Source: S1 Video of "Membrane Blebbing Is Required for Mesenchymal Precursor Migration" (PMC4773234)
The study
The authors isolate mesenchymal precursors from explants of adult mouse (C57BL6) heart ventricle, adipose tissue and skeletal muscle. They film them in culture and ask how they attach, change shape and move, and what kinds of surface protrusion (for example lamellipodia or blebs) they form.

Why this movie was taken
It is part of the basic description of untreated cells soon after plating. It shows cardiac precursors 6 hours after seeding on a surface without any coating; no inhibitor is mentioned. It is a single grey-scale field with a 40x objective and no fluorescent marker, apparently phase contrast on an inverted microscope. Black bars at the left and right are only the video frame. Images were taken every 5 s and stitched together with a stated one-second gap; the file may repeat images, so the real time per file frame and the total duration are not certain. No clock or scale bar is visible in the first and last frames.

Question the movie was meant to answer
What do the shape and surface of these cells do at this stage after seeding, where on the cell, and how quickly?

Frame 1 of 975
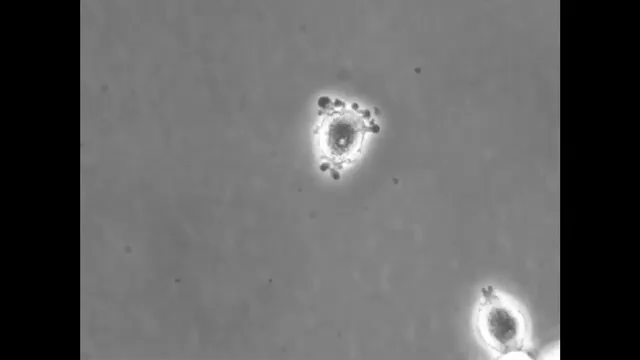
These cardiac mesenchymal precursors are six hours into settling on an uncoated surface, and they are still thick and poorly spread, with a bright phase halo hugging a dense, granular cell body. Each cell is a pressurised cytoplasm held in by a plasma membrane tethered to a contractile actomyosin cortex. In other cells, where the cortex tears or the membrane detaches, cytosol pushes out a rounded bleb within seconds; actin and myosin then rebuild beneath it and usually pull it back over a minute or so. Spreading by lamellipodia instead needs branched actin polymerisation coupled to adhesions, which an uncoated surface may support only weakly at first.

The central cell carries round, phase-dense knobs about one end and a smaller pair at the opposite end, leaving its flanks comparatively smooth. At least one knob sits on a narrow stalk. The neighbouring cell is spindle-shaped, with a small cluster at one tip, and touches a very bright, probably rounded cell. No broad, flat lamellipodium is evident.

The knobs are probably blebs, concentrated at the cell's ends, where the cortex may be weaker or more contractile. One frame cannot exclude retraction remnants or apoptotic blebbing; repeated growth and withdrawal would favour dynamic blebs, and the movie tests that.

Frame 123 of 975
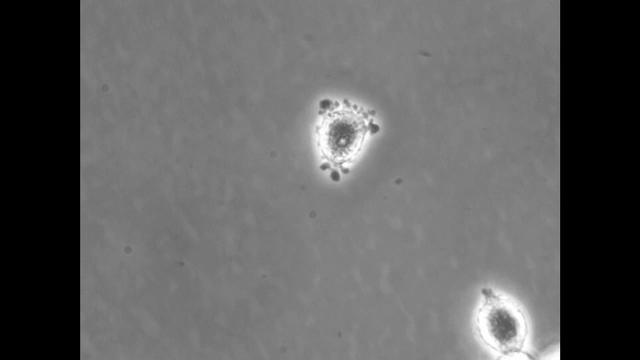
The central cell is remodelling its knobs one by one while its body stays put, which supports living, pressure-driven blebs over inert retraction remnants. At the narrower end, the outermost knob swells early, and a third emerges beside it late in the interval. On the opposite end, the stalked knob keeps its size while its stalk and a second lobe thicken, and several mid-sized neighbours shrink as small new ones appear among them. Growth and shrinkage side by side suggest local control: probably cytosol fills a patch where the membrane has come off the cortex, while actomyosin reassembles and contracts under another.

Blebbing remains confined to the same two ends, and no lamellipodium appears. The neighbour's forked tip cluster merges or partly withdraws into a more compact knob.

The largest corner knob lasts throughout but loses roughly a third of its area. The file holds each image for about 25 frames, so at 5 s per image the interval is only some 20 s. That fits a bleb in slow withdrawal: in other cells, blebs expand over some 10–30 s and retract over 1–2 min [PMC4632591].

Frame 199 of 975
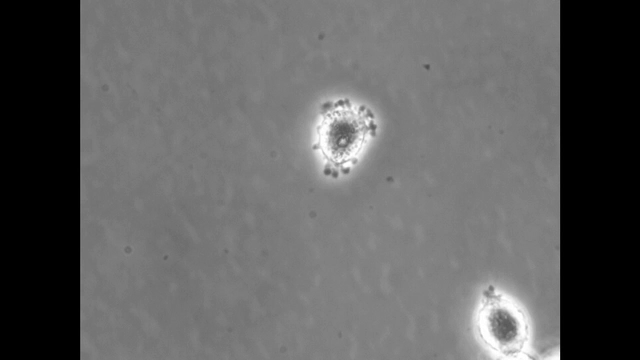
The central cell is turning its blebs over quickly, with old ones withdrawing as neighbours fill. At the narrow end, the largest knob shrinks, mostly late in the interval, just as the one beside it swells to match it. The corner knob becomes smaller and paler, the stalked knob breaks down into a cluster of smaller lobes, and a pair between them enlarges. Cortex is probably reassembling and contracting under the older blebs while cytosol enters nearby patches of detached membrane; direct flow from one bleb to the next is possible but not shown.

Small knobs now also sit on both flanks, so blebbing is no longer limited to the two ends. The neighbour re-extends a small knob at its tip. Neither cell spreads or moves.

The interval covers three image steps, nominally some 15 s. The corner knob has been fading gradually since the start, whereas the narrow-end knob refills within about one step, the fast filling and slower withdrawal expected of blebs.

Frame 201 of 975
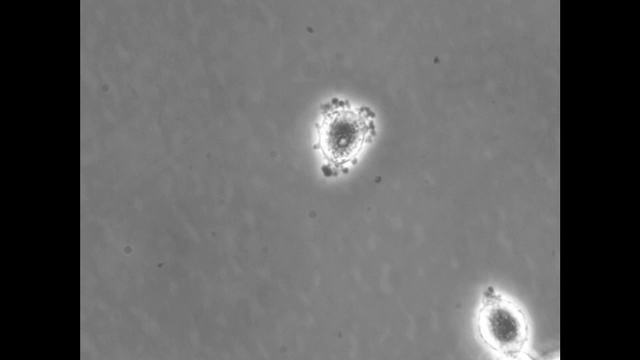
The central cell redistributes its blebs within one image step, so some grow or shrink faster than the sampling can follow. At the narrow end, where two blebs had just become equal, one enlarges into a two-lobed mass while its partner shrinks to a small, pale knob. At the opposite end, a small knob beside the central bleb inflates into a full round one, the corner knob becomes smaller and paler, and the cluster on the other corner rearranges into smaller lobes, with a pale one extending along the flank.

Growth in seconds fits cytosol driven into freshly detached membrane. Shrinkage this abrupt is quicker than cortex rebuilding usually allows, so cytosol may be draining into the cell or the adjoining bleb, or the pair may have partly merged or overlapped. A longer real gap is also likely: loose particles drift about twice as far as in a usual step, so perhaps 10 s rather than the nominal 5 s passed.

The cell outline and vacuole-like inclusion stay put, so this turnover is confined to the periphery; the neighbour hardly changes.

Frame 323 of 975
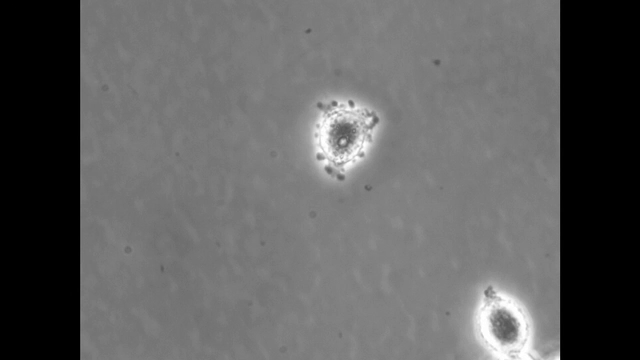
The central cell is inflating new blebs faster than it withdraws old ones, the asymmetry expected if pressure fills detached membrane quickly while actomyosin must reassemble before pulling it back. At the narrow end, the two-lobed mass shrinks gradually over four image steps (nominally some 20 s), while a fresh bleb appears beside it at the tip within about one step and then enlarges. A small knob on the adjacent flank similarly swells early and persists. At the opposite end, the right member of the central pair dwindles before a new bleb emerges farther along.

The pale corner bleb darkens and projects again late on, either refilling or being replaced, so that patch probably remains weakly attached to cortex. The other corner's small lobes give way to a larger, protruding mass, perhaps by merging or overlap.

This gradual withdrawal fits cortical contraction. It concerns a different bleb from the one that shrank abruptly, so it does not settle whether that one drained. Blebs now lie more evenly around the cell, without spreading or net movement; the neighbour's tip knob becomes smaller and irregular.

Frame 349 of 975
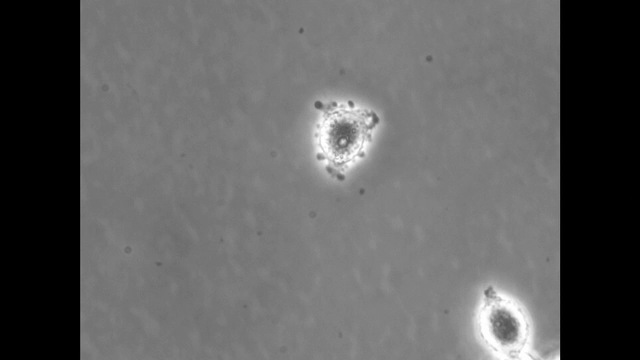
The central cell mainly refills one bleb in this single image step (nominally about 5 s). The corner bleb that had paled and then re-emerged swells into a larger, denser, rounder knob, bulging farther from the body. Its nearest neighbour along that end shrinks, and the next one thins slightly. At the narrow end, the older two-lobed mass keeps dwindling while the younger bleb at the tip holds its size.

The swelling supports my suggestion that the corner is a repeatedly used site: its membrane is probably still poorly tethered to cortex, so internal pressure can push cytosol back in before actomyosin closes it off. The blebs that shrink probably have cortex contracting beneath them; local drainage toward the corner bleb is possible, but no flow is visible.

Most flank blebs and the opposite corner's mass change little, so sites are at different stages rather than pulsing together. The cell body neither spreads nor moves, and the neighbour is essentially unchanged.

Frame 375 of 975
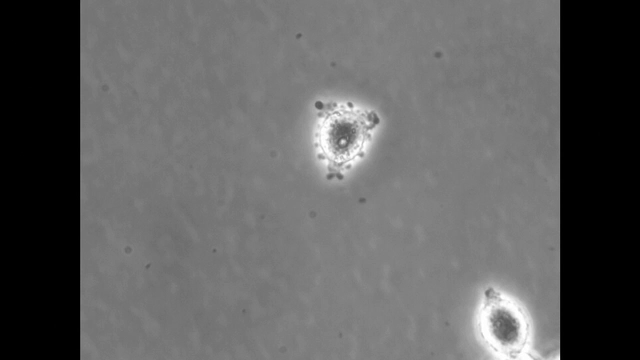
The central cell renews blebs at the narrow end within a single image step, nominally about 5 s, then the file simply repeats that image. The older mass there had been dwindling, but now a compact, dense knob stands level with the tip bleb, and the two sit side by side on a paler base. Either cytosol has refilled the withdrawing bleb, or a new one has broken out of its edge before its cortex matured. So the contraction I inferred there did not lead to steady, complete withdrawal.

Small knobs also emerge on the flank just below the large corner bleb, lower on that flank, and beside the narrow end, while an existing flank knob thins slightly. The corner bleb stays full and slightly rounder, probably before cortical contraction takes hold; the opposite corner's mass only rearranges its lobes.

Internal pressure therefore still finds weak membrane–cortex attachment at many sites. The cell body keeps its outline without spreading, and the neighbour barely changes.

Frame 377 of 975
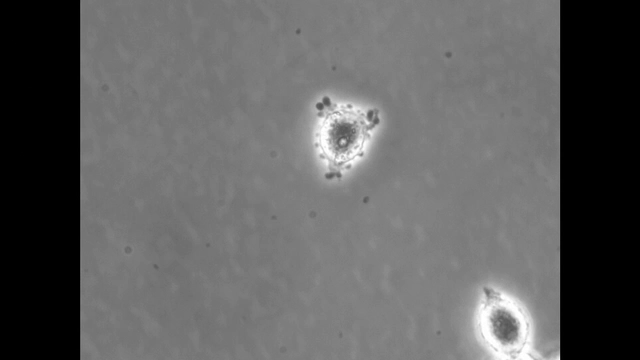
The central cell inflates a new full-sized bleb within one image step, nominally about 5 s. It appears beside the large corner bleb, where only small, pale knobs stood before. The corner bleb stays dense and loses little size, so the newcomer was probably filled mainly from the cell body; this weakens the idea of drainage between adjoining blebs, at least here. Its position suggests that membrane detachment spread sideways from the same weak patch, although a separate cortical break nearby would look alike.

At the opposite corner, a pale lobe fills into a dense oval while the outer lobe shrinks slightly. At the narrow end, one of the paired blebs lengthens as its partner contracts to a small knob with a faint tail. The bleb midway along the broad end and a lower flank knob also shrink, consistent with cortex recovering there.

The neighbour's tip knob narrows to a paler point, probably withdrawing. Neither cell body spreads or moves.

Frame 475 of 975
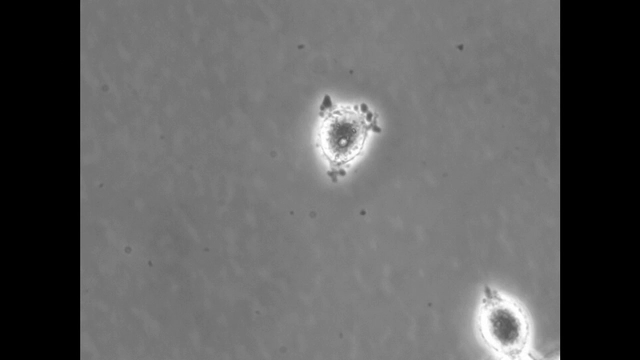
The central cell is withdrawing many of its flank blebs while its three corners stay active, so blebbing again concentrates where membrane–cortex attachment is probably weakest. Small knobs along both flanks fade through the interval, leaving smoother edges by its end, as expected if rebuilt cortex pulls their membrane back.

Of the paired corner blebs, one shrinks steadily over three image steps (nominally some 15 s) while the other lengthens in the first and then narrows into a dense, pointed mass. Cortical contraction may be pushing cytosol from one to the other, but independent withdrawal and filling would look alike. The pointed shape is unlike a freely inflated bleb, suggesting partial cortex recovery, a tethered tip or overlapping blebs.

At the opposite corner, a new bleb fills along the broad end, then the outer lobe juts sideways within about one step. At the narrow end, a small knob rounds up before the longer bleb beside it abruptly breaks into paler lobes. The neighbour's tip knob becomes narrower and fragmented; neither cell spreads or moves.

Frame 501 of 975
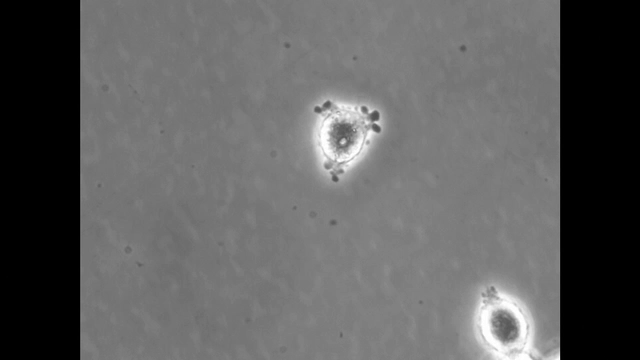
The central cell reverses the balance at its pointed corner: the elongated bleb now withdraws while a small knob beside it refills, over two image steps (nominally some 10 s). In the first step the pointed mass shortens and the knob appears on its outer side; in the second, the two become nearly equal. Rebuilt cortex is probably contracting under one as cytosol fills the other, and exchange between them remains possible.

At the opposite corner, however, two neighbouring lobes round up together in the first step, so a bleb there can fill without its partner emptying. One then swells further while those flanking it shrink slightly. Pressure from the cell body, with local differences in membrane–cortex attachment, explains both patterns.

The narrow end replaces its broken lobes with a dense tip knob and a paler bleb near the body, then holds them. A small flank knob also returns, so flank blebbing has quietened rather than stopped. The neighbour's pointed tip gives way to small rounded lobes; neither cell spreads or moves.

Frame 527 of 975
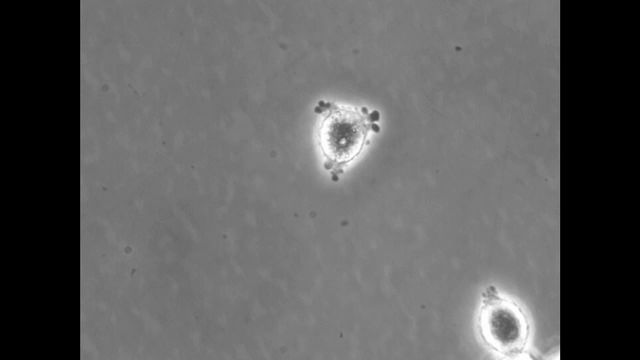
The central cell pushes out a third bleb at its formerly pointed corner in the one image step this interval contains (nominally about 5 s). Where two blebs had become nearly equal, a compact, dense knob now stands between them on the outer side. The one nearer the broad end has narrowed to a small lobe, while the outermost keeps most of its size. Cytosol may have shifted from the shrinking bleb into the new one, or the older bleb may have been pinched into two lobes as cortex reassembled across part of it. A fresh detachment fed from the cell body would look the same.

The opposite corner's three blebs keep their places, with the outer ones shrinking slightly at most, and the narrow end and flank knob hardly change. Bleb renewal is therefore local rather than a cell-wide pressure pulse. Both cell bodies stay put although loose particles nearby drift, so the cells are probably already attached, though not spreading.

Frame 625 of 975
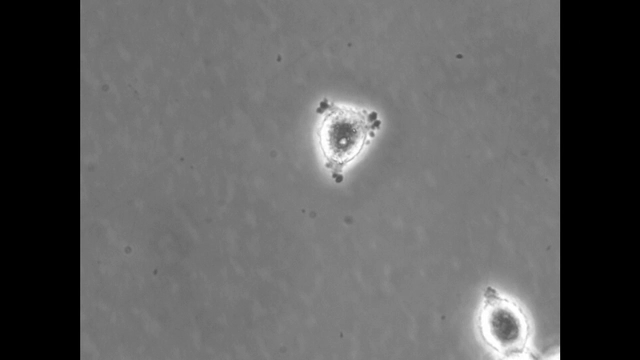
The central cell divides its outer blebs into smaller units at the corner opposite the formerly pointed one over three image steps (nominally some 15 s), as though cortex is recovering patch by patch beneath them. The bleb below the dense knob shrinks in the first step while a small knob appears next to it on the flank, then becomes a cluster of small lobes in the second. In the third, the dense knob itself gets smaller and irregular as an adjacent lobe fills. Reassembling actomyosin probably pinches bulging membrane into lobes, with some cytosol shifting sideways; separate blebs replacing one another would look similar.

At the formerly pointed corner, three lobes condense into two, by merging, overlap or withdrawal, before a tiny knob emerges on top. At the narrow end, the tip knob abruptly gains a dense partner in the second step and keeps it, while the paler bleb near the body shrinks.

The three corners thus remain active sites out of phase, with a few small flank knobs. The neighbour's tip lobes draw into a compact knob; neither cell spreads or moves.

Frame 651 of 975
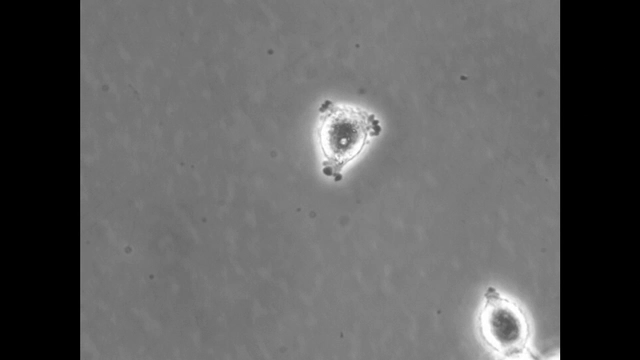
The central cell pushes out a full-sized bleb at its narrow end, beside one that had been closing. The pale bleb near the body darkens and rounds slightly in the first image step. In the second (nominally 5 s each), it remains as a small pale knob while a new dense bleb breaks out between it and the tip, growing larger than the tip knob. The tip knob loses about a third of its area in that step, so it may have supplied some of the cytosol, but not enough to fill the newcomer; the rest probably came from the cell body. Membrane detachment may have spread from the older site to its neighbour, though a separate break would look similar.

The two broad-end corners are breaking up instead. At the corner opposite the formerly pointed one, the lower lobe fills in the first step as the knob above it shrinks; the group then tightens into smaller, irregular lobes, and the nearby flank knob merges or withdraws. The formerly pointed corner's mass shrinks slightly, then splits into small lobes, probably as patchy cortex contracts beneath it.

Neither cell body spreads or moves, and the neighbour barely changes.

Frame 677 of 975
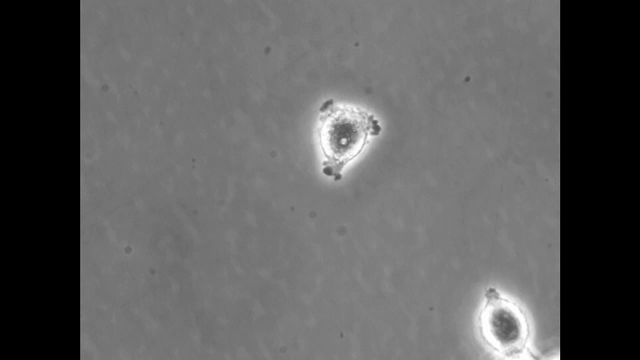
The central cell smooths one bleb cluster while its other sites nearly pause, in the one image step this interval contains (nominally about 5 s). At the formerly pointed corner, the small lobes that had just split apart become a single elongated, dense mass slanting outward from the body. If patchy cortex had been pinching that membrane, its hold has probably given way, letting cytosol refill the grooves between lobes; a new bleb overlapping the old ones would look similar. The splitting was therefore not a lasting step toward withdrawal.

At the narrow end, the new bleb keeps its size and broadens slightly toward the tip knob, which becomes a little smaller and less regular, perhaps as cortex begins to contract beneath it. The pale knob beside it on the body side persists. The opposite corner keeps its cluster with only slight rearrangement, so the sites remain out of phase.

Neither cell spreads or moves, though loose particles shift in the medium, and the neighbour's tip knob barely changes.

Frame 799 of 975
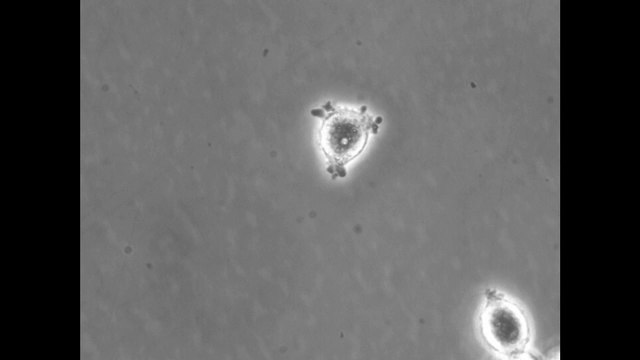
The central cell replaces old blebs with new ones beside them at all three corners, over four image steps (nominally some 20 s). At the formerly pointed corner with its slanting mass, a round bleb bulges from the outer side in the second step, then lengthens outward in the third as the older mass narrows. The older mass then puckers into small, angular lobes after the new bleb has stopped growing. That late shrinkage fits actomyosin contracting under rebuilt cortex better than drainage into its neighbour, though earlier exchange remains possible.

At the narrow end, the larger bleb dwindles gradually while its tip-side neighbour swells and overtakes it. The opposite corner tightens and shrinks before a round knob emerges there within one step; a small knob also darkens on the broad end, where only a faint bump preceded it.

Renewal beside older blebs suggests that weak membrane–cortex attachment persists around these corners even as individual patches heal. The neighbour's tip knob flattens into small lobes; neither cell spreads or moves.

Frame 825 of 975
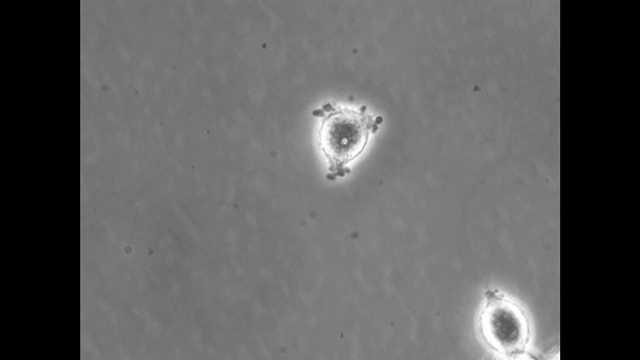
The central cell rebuilds its narrow-end bleb cluster in the single image step here (nominally about 5 s), while its other corners continue stages already under way. The large bleb there gives way to smaller lobes, one facing the opposite flank, as a dense oval bleb juts sideways at the tip where only a small knob and a paler bleb had been. Cytosol probably moved from the collapsing bleb into adjoining loosely held membrane, because a loss this fast is hard to explain by cortex rebuilding alone. Filling from the cell body, or overlapping blebs, could look similar.

At the corner opposite the formerly pointed one, the new knob grows rounder and denser as the lobe beneath it narrows, so it is still inflating. At the formerly pointed corner, the outward bleb shortens and the older one stays angular, consistent with cortex now contracting beneath both.

The broad-end knob and the neighbour's tip barely change, and neither cell spreads or moves.

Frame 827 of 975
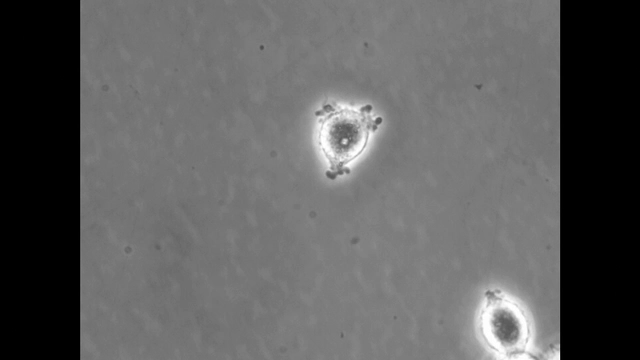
The central cell inflates a bleb on its broad end in one image step (nominally about 5 s), at the knob that only darkened before and then barely changed. It grows outward into a dense, two-lobed mass. The nearby knob at the corner opposite the formerly pointed one keeps its size and only the small lobe beneath it shrinks, so most of the cytosol probably came from the cell body. A quiet spell and then sudden filling suggests that a small membrane detachment widened, though a second bleb beside the first would look alike.

At the narrow end, the sideways bleb swells and gains a second lobe as the middle lobes shrink, consistent with cytosol shifting locally, though body pressure could also feed it. The formerly pointed corner's outward bleb keeps shortening, as expected if cortex is contracting beneath it, while a pale knob appears on the flank below.

At the field edge, dark material appears along the formerly smooth margin of the cell touching the neighbour. Its form does not tell blebs from loose debris lodged there, so this single step cannot show that the edge cell blebs too. The neighbour hardly changes, and neither main cell spreads or moves.

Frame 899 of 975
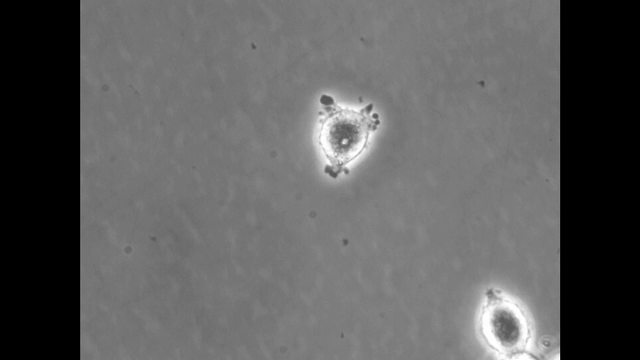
The central cell inflates its largest recent bleb at the formerly pointed corner, where the outward bleb had been shortening. In the first of two image steps (nominally 5 s each), a dense, round bleb appears beyond the older angular lobes; in the second, it grows by nearly half in area and becomes angular. Pressure has probably reopened weak membrane–cortex attachment before the site healed, and the later angular shape may reflect patchy cortex recovery or overlapping blebs.

Meanwhile the broad-end mass narrows to a pointed wedge as its paler lobe fades. The opposite corner's knob divides into two smaller lobes with about the same total area, so it is being pinched or rearranged by recovering cortex, or replaced, rather than withdrawn. The narrow-end lobes condense into a broader mass. A small dark body stands clear of the cell beside the wedge. A blurred speck already lay off that end before, so passing debris is likelier than a tethered bleb or shed fragment, though neither is excluded.

The dark material at the edge cell's margin has come away as a ringed body in the medium, so it was probably drifting debris rather than blebs. Neither main cell spreads or moves.

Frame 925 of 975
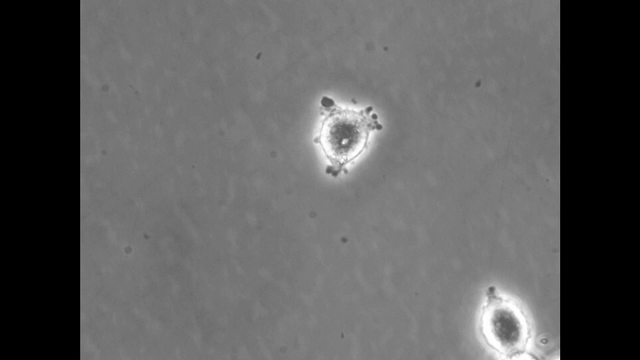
The central cell begins to withdraw several blebs in this single image step (nominally about 5 s), while still opening new ones. At the formerly pointed corner, the large bleb settles slightly toward the body with almost no loss of area, the broad-end wedge shrinks to a small knob, and the narrow-end mass contracts into separate lobes. Cortex is probably contracting beneath all three, patch by patch at the narrow end. The large bleb's small change, a step after it grew, fits the usual slow withdrawal after rapid filling.

Meanwhile, a lobe at the opposite corner fills and juts outward, and a rounded knob appears on the smooth flank below the formerly pointed corner. That knob lies away from any shrinking bleb, so it was probably filled from the cell body through a fresh local membrane detachment.

The small dark body beyond the broad end shifts and changes shape but stays close by; a tether or slow drift remains possible. The neighbour's flattened tip lobes become a compact, dense knob, so its tip still blebs. Neither cell spreads or moves.

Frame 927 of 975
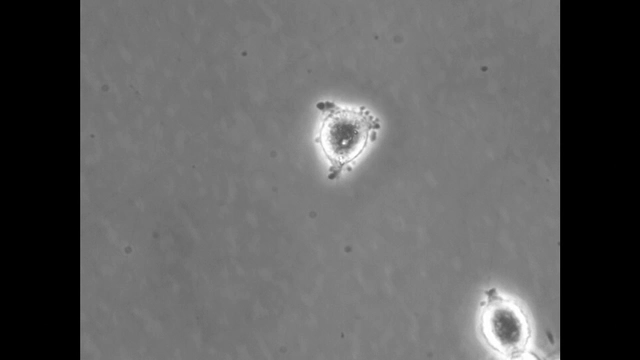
The central cell splits its larger blebs into smaller units in one image step, as though cortex is recovering unevenly beneath them. The large bleb at the formerly pointed corner, intact and only settling before, becomes a dense outer knob with a paler lobe beside it, together about a third smaller. Reassembling actomyosin may have pinched it, though a new bleb overlapping a shrunken old one would look similar. At the opposite corner, the lobe that had jutted outward shrinks and the cluster becomes a chain of small knobs. This is the largest change in any step so far, and loose particles drift about twice as far as usual. The real gap was therefore probably longer than the nominal 5 s, so the collapse need not be unusually fast.

An oblong bleb appears on the smooth flank just below that chain, probably where membrane detachment spread sideways, fed by the collapsing lobes or the cell body. The narrow-end lobes merge or rearrange into one outward-pointing bleb, so their separation was not steady withdrawal.

The small dark body beyond the broad end is gone, which favours loose material over a tethered bleb. The neighbour's compact tip knob turns angular as a small knob appears beside it; neither cell spreads or moves.

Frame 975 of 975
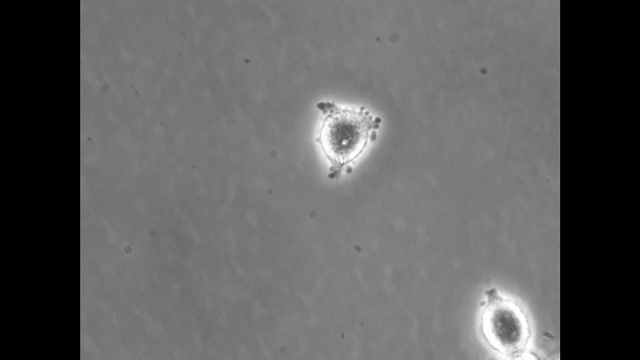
The central cell inflates two blebs in this interval's single image step (nominally about 5 s) while its larger ones hold or contract slightly. At the corner opposite the formerly pointed one, a round, dense bleb emerges from the outer edge of the chain of small knobs. The oblong flank bleb below keeps most of its size, so the newcomer was probably filled mainly from the cell body, through membrane that had not yet reattached firmly to cortex. Beside the narrow end, a small knob swells and darkens as the main bleb there shrinks slightly; a local shift of cytosol or independent filling would look alike. The formerly pointed corner's bleb becomes more lobed, consistent with patchy cortical contraction.

The neighbour barely changes, and loose particles drift past both fixed cell bodies. Over about 39 images, nominally some three minutes, the central cell kept renewing blebs, mostly at its three corners, without spreading, migrating or forming a lamellipodium. Sustained, reversible turnover in an intact cell argues against inert remnants, although morphology alone cannot exclude early apoptosis.

